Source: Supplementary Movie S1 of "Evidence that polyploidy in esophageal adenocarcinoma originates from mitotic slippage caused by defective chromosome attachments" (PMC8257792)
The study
The authors examine cell division in human cell lines and patient-derived organoids representing Barrett's esophagus (a pre-cancerous condition) and esophageal adenocarcinoma, using fixed-cell staining, live imaging and genomics, to investigate where polyploidy comes from.

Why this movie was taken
It belongs to a set of time-lapse recordings comparing Barrett's and adenocarcinoma lines. This one films CPA cells, a non-dysplastic, near-diploid Barrett's esophagus line with wild-type p53, with no drug treatment described. DNA is labelled with the live dye SiR-DNA (far red). There are two panels: the left, grey panel appears to be brightfield and the right, magenta on black, SiR-DNA (channels inferred from the methods). Widefield imaging at 37 °C, one image every 5 min. The printed clock runs from -5 to 125 min; in the matching figure, time zero is nuclear envelope breakdown. Playback is 5 frames per second. Scale bar 10 µm.

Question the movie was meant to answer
How do the chromosomes and the cell behave over the recording, and with what timing?

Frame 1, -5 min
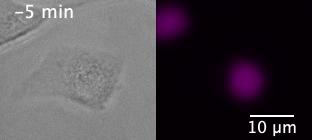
This Barrett's cell is about to enter mitosis: the clock places it 5 min before nuclear envelope breakdown, so it is probably in prophase, with Cdk1-cyclin B driving chromosome condensation. Its DNA, reported by SiR-DNA, still forms one smooth, rounded mass roughly 7–8 µm across, as expected inside an intact nucleus, though widefield blur would hide individual condensing chromosomes. The cell body is still flat and angular, with granular cytoplasm around the nucleus and thin margins attached to the substrate, including a long, faint tail on the side away from the nearest neighbour, so mitotic rounding has barely begun, if at all. A neighbour at the edge of the field also holds a single nucleus and gives an interphase comparison.

In a normal division, envelope breakdown lets spindle microtubules capture kinetochores and align the chromosomes at a metaphase plate. The spindle checkpoint restrains APC/C-Cdc20 until every kinetochore is attached; separase then cleaves cohesin, the sister chromatids part, and an actomyosin ring splits the cytoplasm. A failure of segregation or cytokinesis, or an exit from mitosis without either, can leave one cell with doubled DNA. CPA cells are near-diploid with wild-type p53, so this recording tests how faithfully, and how fast, a pre-cancerous cell completes these steps without drug treatment.

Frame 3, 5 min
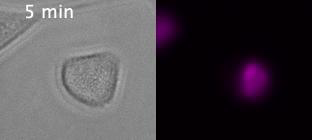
The cell has passed nuclear envelope breakdown and is now in early prometaphase, rounding up as its chromosomes gather. By 0 min the thin margin had already drawn in to a tapered point, and by 5 min the body is compact, about 11 µm across and thick-edged, with a bright halo, but still clearly angular. So rounding was under way by envelope breakdown and is well advanced, not finished, 5 min after it. In other cells, Cdk1 activity loosens focal adhesions, partly by triggering kindlin degradation (PMC9106588), while Ect2–RhoA builds a stiff, rounded cortex (PMC3763371) that works with rising internal pressure; the same is probably happening here, making room for a spindle.

The DNA has narrowed from a near-circle to an oval roughly 5 by 7 µm. SiR-DNA is brighter at its peak and uneven, yet its total over the cell has hardly changed, and the neighbour's nucleus shows no such brightening. This fits a constant amount of DNA being packed more tightly as condensed chromosomes are gathered by spindle microtubules, although rounding could also bring the DNA into better focus. No distinct metaphase plate is visible yet, so the spindle checkpoint is presumably still active.

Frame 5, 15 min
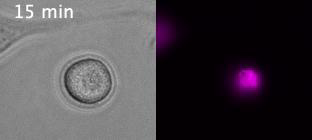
The cell is in prometaphase, with its chromosomes gathering toward the cell centre as it finishes rounding. The corners soften by 10 min, and the outline is nearly circular, about 10 µm across, at 15 min. SiR-DNA shows an oblong, slightly bent mass at 10 min, then a brighter, compact clump under 5 µm across at 15 min, a little closer to the middle of the cell than before though still slightly off centre. The spindle is probably capturing kinetochores, with dynein, CENP-E and chromokinesins helping to move chromosomes toward its equator. The total SiR-DNA signal stays within a few per cent while its peak rises by more than half from 5 min, and the neighbour's nucleus stays dim, so denser packing, perhaps with sharper focus, explains the brightening better than extra staining.

The clump is not a clear bar, so either alignment is incomplete or a plate is tilted or seen face-on. No sister chromatids have separated, consistent with the checkpoint still restraining APC/C.

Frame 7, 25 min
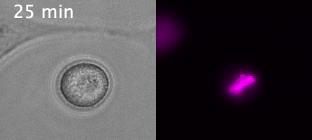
The chromosomes have reached the spindle equator, and the cell is now at or close to metaphase. The SiR-DNA clump becomes a thick, ragged bar by 20 min, then a narrower, brighter one about 6 µm long by 25 min. The spindle probably reaches this state through balanced pulling on sister kinetochores, with Aurora B correcting faulty attachments and kinesins damping chromosome movement. Some of the change could come from an already formed plate turning edge-on. Either way, this view puts the spindle axis roughly parallel to the substrate, so a division along it would place the daughters side by side.

A plate within 20–25 min of envelope breakdown is ordinary timing for human cells. No chromosome clearly lies at a pole, although a faint shoulder on one side leaves full alignment uncertain. The sisters remain together, so cohesin is still holding them; whether the checkpoint has been satisfied cannot be seen. The cell stays round, with no furrow.

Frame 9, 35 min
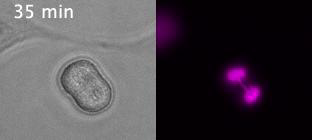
The cell has entered anaphase and begun cytokinesis, but a thread of DNA still links the separating chromosome sets. The plate broadens by 30 min, which could be the first sister separation or a slight tilt. By 35 min, two masses lie about 5–6 µm apart along the axis expected from the plate. APC/C-Cdc20 has therefore probably been released and separase has cleaved cohesin, some 30 min after envelope breakdown. Kinetochore-fibre shortening and spindle elongation would then move the sets apart.

The cell lengthens along the same axis and indents on both sides between the sets, to a waist of about 8 µm, as expected if midzone signals activate Ect2–RhoA and an actomyosin ring there.

Because SiR-DNA shows the thread, it is bulk chromatin; ultrafine bridges, common in normal anaphase, do not take up ordinary DNA dyes (PMC8699595). It could be a trailing chromosome arm, lagging or stretched, misattached chromatin, or a true bridge from a dicentric chromosome or unresolved catenation; one frame in early furrowing cannot say which. If such chromatin persists in the cleavage plane it could delay abscission or, as in other cells, break or make the furrow regress.

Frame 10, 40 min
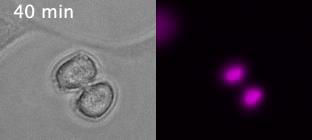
The cell has nearly finished furrowing and is now in late anaphase or telophase, with two similar-sized daughters joined by a neck no more than about 2 µm wide. The waist was still some 8 µm across at 35 min, so the actomyosin ring has probably done most of its constriction within these 5 min, squeezing the spindle midzone toward a midbody. The chromosome sets have moved only about 1 µm further apart, so most of their separation came before most of the furrowing.

Each daughter holds one compact, similarly bright SiR-DNA mass, consistent with roughly equal segregation. The thread between them is no longer visible. A trailing arm or lagging chromatin may have been drawn into its mass, or topoisomerase II may have freed a last catenation; breakage, or a bridge too thin or out of focus to detect, also remains possible. The furrow has not regressed so far.

Both daughters have become irregular, with corners and small bulges. This is probably cortical distortion as the furrow squeezes cytoplasm outward, perhaps blebbing; early relaxation and re-spreading as Cdk1 activity falls would be the alternative, and this moment alone cannot decide. Abscission cannot be judged here.

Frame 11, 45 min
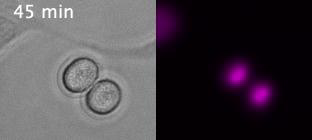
The two daughters are now in telophase, each rounded into a smooth oval and pressed against its sister, so furrow ingression looks complete about 45 min after envelope breakdown. The narrow neck can no longer be made out; an intercellular bridge with a midbody probably persists at the contact, since abscission in other human cells often follows an hour or more later.

The corners and bulges of 5 min earlier have disappeared, which favours transient cortical distortion during furrowing over re-spreading. Cortical tension has probably evened out since, and re-adhesion has not visibly started. Meanwhile a thin margin on the neighbours' side has advanced about 4 µm since 25 min and now lies some 3 µm from the nearer daughter.

The chromosome sets are hardly further apart, suggesting that spindle elongation is essentially over, although the pair has turned by about 10°. Each SiR-DNA mass is a little dimmer with softer edges, which could mark early decondensation as nuclear envelopes re-form, or slight defocus. No chromatin thread has reappeared and the furrow shows no regression, so one nucleus per daughter remains the likely outcome.

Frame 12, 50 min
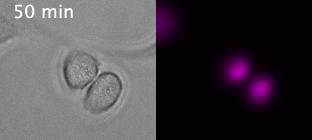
The daughters are leaving mitosis and have probably begun to relax and re-attach. Their smooth ovals become uneven: one daughter gains blunt corners and its edge now all but meets the neighbours' thin margin, while the other stretches roughly parallel to the contact and tapers to a faint, thin end. The dark, thick outline of the rounded cells weakens over the same 5 min, as expected if they are flattening. Falling Cdk1 activity and returning phosphatase activity would lower cortical tension and let integrin adhesions rebuild. The similar corners at 40 min proved transient, so this needs to persist to count as re-spreading. Both chromosome masses have already moved about 1 µm toward the neighbours, more than the neighbour's nucleus moves.

The SiR-DNA masses are broader, softer and a little dimmer at their peaks again, but the total signal has not fallen and the neighbour's nucleus changes little, so bleaching is not the explanation. That strengthens the case for chromatin decondensing inside re-forming envelopes, although sinking out of focus as the cells flatten could contribute. The masses are no further apart, perhaps slightly closer, so spindle elongation has ended. The daughters remain separated by a clear boundary, with no detectable bridge or furrow regression.

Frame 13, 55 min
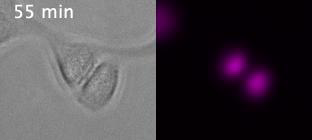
The daughters are re-spreading, and the one nearer the neighbours is doing so faster. Its rounded outline has opened into a wedge within 5 min: a straight, taut flank now runs out toward the neighbouring cells, and its far edge thins until it blends with their margin, which had come up to it by 50 min. The other daughter keeps a thicker outline but tapers to a blunt point. The shape change begun at 50 min has therefore persisted and grown, so it now counts as re-spreading. Rac- and Arp2/3-driven protrusion and new integrin adhesions are probably responsible, perhaps with cadherin contacts re-forming. In other epithelial cells, daughters respread along retraction fibres into their mother's footprint (PMC7614879); here neither has yet spread back into the tail that the mother withdrew, so contact with the neighbours looks the likelier guide.

Both SiR-DNA masses shift another 1.5 µm toward the neighbours while the neighbour's nucleus barely moves, so the pair is probably being pulled by this adhesion, though whether the daughter or the neighbour pulls is not shown. Their spacing is unchanged. They dim slightly again, consistent with continuing decondensation or defocus. A straight boundary still separates the daughters, with no furrow regression; abscission remains unseen.

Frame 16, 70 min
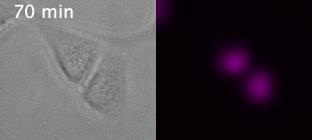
Both daughters are now flattening back toward an interphase shape, with the outer one catching up. Its thick outline fades by 60 min, and by 65–70 min its far side has become a broad, thin margin, probably a lamella built by Rac-driven actin polymerisation and new adhesions. Its sister stays a wedge stretched toward the neighbouring cells. The straight boundary between them persists 70 min after envelope breakdown, so cytokinesis is holding. A small bright knot at one end of the contact by 65–70 min could be a midbody or just a refractile gap; abscission remains unresolved.

The SiR-DNA masses move apart by about a fifth, mostly after 60 min. The spindle's work is long over, so each nucleus is probably being carried as its daughter spreads. Each mass keeps broadening and dimming, consistent with decondensing chromatin in a growing nucleus, though flattening out of focus could contribute and the neighbour's nucleus, now leaving the field, is a poorer control. Each daughter shows one nucleus, with no detectable micronucleus.

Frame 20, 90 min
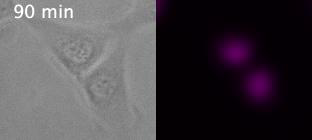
Both daughters are now rebuilding interphase nuclei as they flatten. From about 80 min, rounded nuclear areas emerge from the granular cytoplasm, first clearest in the daughter nearer the neighbours. By 90 min each matches its SiR-DNA mass and contains dark spots, probably nucleoli re-forming around ribosomal genes, whose transcription resumes in telophase in other cells (PMC5023730). SiR-DNA keeps softening, and its peak falls by about a fifth from 70 min while the total signal falls by less than a tenth; with the new nuclear outlines, this favours continuing decondensation and nuclear growth, with defocus perhaps adding to it.

The outer daughter still has a thick, stepped edge at 75–80 min, then flattens into a wedge whose thin margins taper away from its sister. The nuclei are about 15% further apart, mainly because the nucleus nearer the neighbours moves toward them, again probably carried by spreading and adhesion.

The boundary persists with one nucleus on each side, so furrow regression into a binucleate cell looks increasingly unlikely. The bright knot did not remain distinct, which weakens its reading as a midbody; abscission is still unresolved.

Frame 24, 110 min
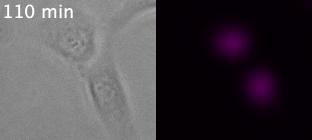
The daughters are now behaving as two separate interphase cells, moving apart as each spreads in its own direction. The outer daughter remodels from a wedge into a narrow, nearly parallel-sided cell whose far end has left the field by 110 min, while its nucleus stays only slightly oval. Its sister stays broad and anchored toward the neighbours, with a convex edge curving around its nucleus where the long, straight contact used to be, so the two now meet only near one corner. The nuclei separate by about another 30%, fastest before 95 min, then gradually. Opposing traction through new adhesions is probably responsible; in HeLa cells, the further daughters can move apart, the later their bridge is cut (PMC9730121). Cytoplasm still meets at the contact, so abscission remains unresolved.

Dark spots persist in both nuclei and are especially distinct in the daughter nearer the neighbours, supporting nucleolar reassembly. SiR-DNA dims further, but now its total falls almost as much as its peak, so bleaching or dye loss probably explains much of it and late decondensation only part. Each daughter keeps a single nucleus with no visible bridge or micronucleus, further evidence against polyploidy arising from this division.

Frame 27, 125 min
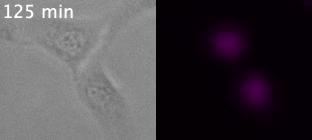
The daughters end the recording as two flattened interphase cells, each with one nucleus. The outer daughter loses its thick, dark flank by 120 min and becomes a thinner spindle shape. Its sister keeps a rounded edge until 120 min, then within 5 min becomes triangular, with a long, straight, bright border facing the outer daughter. Traction between new adhesions probably pulls this border taut, with actomyosin along it.

The nuclei separate by only about another 5%, so the earlier pulling apart has nearly stopped. SiR-DNA dims marginally, and the dark spots remain, including a distinct, probably nucleolar one in the outer nucleus. Nuclear rebuilding therefore seems largely complete. The cells still meet near one corner, so abscission remains unproven.

In this one untreated cell, a plate formed by about 25 min, chromosomes had separated by 35 min and furrowing finished by about 45 min. The early chromatin thread left no visible bridge, micronucleus or binucleate cell through 125 min, so this division shows no route to polyploidy.

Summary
This Barrett's cell divided once, on a bipolar axis, into two mononucleate daughters. Around envelope breakdown (0 min) it withdrew its thin margins and rounded, becoming nearly circular, about 10 µm across, by 15 min, probably through cortical actomyosin tension and loosened adhesions. SiR-DNA gathered into a clump, then a plate by 20–25 min, while its total signal stayed nearly constant, as expected when spindle microtubules attach and align a fixed amount of DNA. The sister sets had separated by 35 min, so APC/C and separase had presumably been activated; the plate's broadening at 30 min may mark the start. A DNA thread joined the sets at 35 min and was undetectable by 40 min. The furrow narrowed to a neck by 40 min, and two rounded daughters lay against each other at 45 min. From 50–55 min they re-spread, probably as Cdk1 activity fell and adhesions rebuilt. SiR-DNA broadened and dimmed, with signal loss contributing later, nuclear outlines returned by 80–90 min, and the nuclei moved apart until about 120 min. At 125 min both cells were flat.

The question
The movie answers this clearly for one cell. The chromosomes aligned at a single plate (20–25 min), separated 30–35 min after envelope breakdown and formed two similar masses. The cell furrowed from 35 to 45 min, and one nucleus per daughter persisted through 125 min. The decisive times are 25, 35, 45 and 125 min. No binucleate cell, visible micronucleus or furrow regression appeared, so this division did not produce polyploidy.

The answer is partial in other respects. Five-minute sampling limits the timing, widefield blur could hide small errors, abscission was never seen, and one cell gives no failure rate. The companion movies of FLO adenocarcinoma cells suggest a contrast: one separates its chromosomes only about 80 min on its clock, and another stays rounded for over 180 min and then loses its plate without dividing. Single cells cannot establish a difference between the lines.

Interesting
The DNA thread at 35 min may be a chromatin bridge, lagging chromatin or a trailing arm that cleared within 5 min. I am fairly sure it is real, but it rests on one frame. The FLO cell the authors show for lagging chromatin has similar strands between its sets for only 5–10 min, so even this ordinary-looking division may include a brief segregation fault. Faster confocal imaging of H2B, with PICH and centromere markers, would distinguish catenated, dicentric, misattached and merely trailing chromatin; γH2AX or 53BP1 in the daughters would test for breakage.

The daughter nearer the neighbours re-spread first, from 55 min, and the outer one followed by about 60–70 min. A thin margin on the neighbours' side had advanced about 4 µm and all but met that daughter by 50 min, and neither daughter refilled the tail the mother had withdrawn. Neighbour contact is therefore a better guess than retained retraction fibres. The asymmetry is clear, its cause unproven. Isolated cells on micropatterns, or E-cadherin blocking, would test it.

The nuclei moved apart by roughly three-quarters between 60 and 110 min (about 7 to 12 µm), long after anaphase, so daughter traction probably carried them. I am sure of the motion, less of its cause or any effect on abscission. Traction-force microscopy with tubulin and CHMP4B reporters, with and without low-dose blebbistatin added after furrowing, would test both.

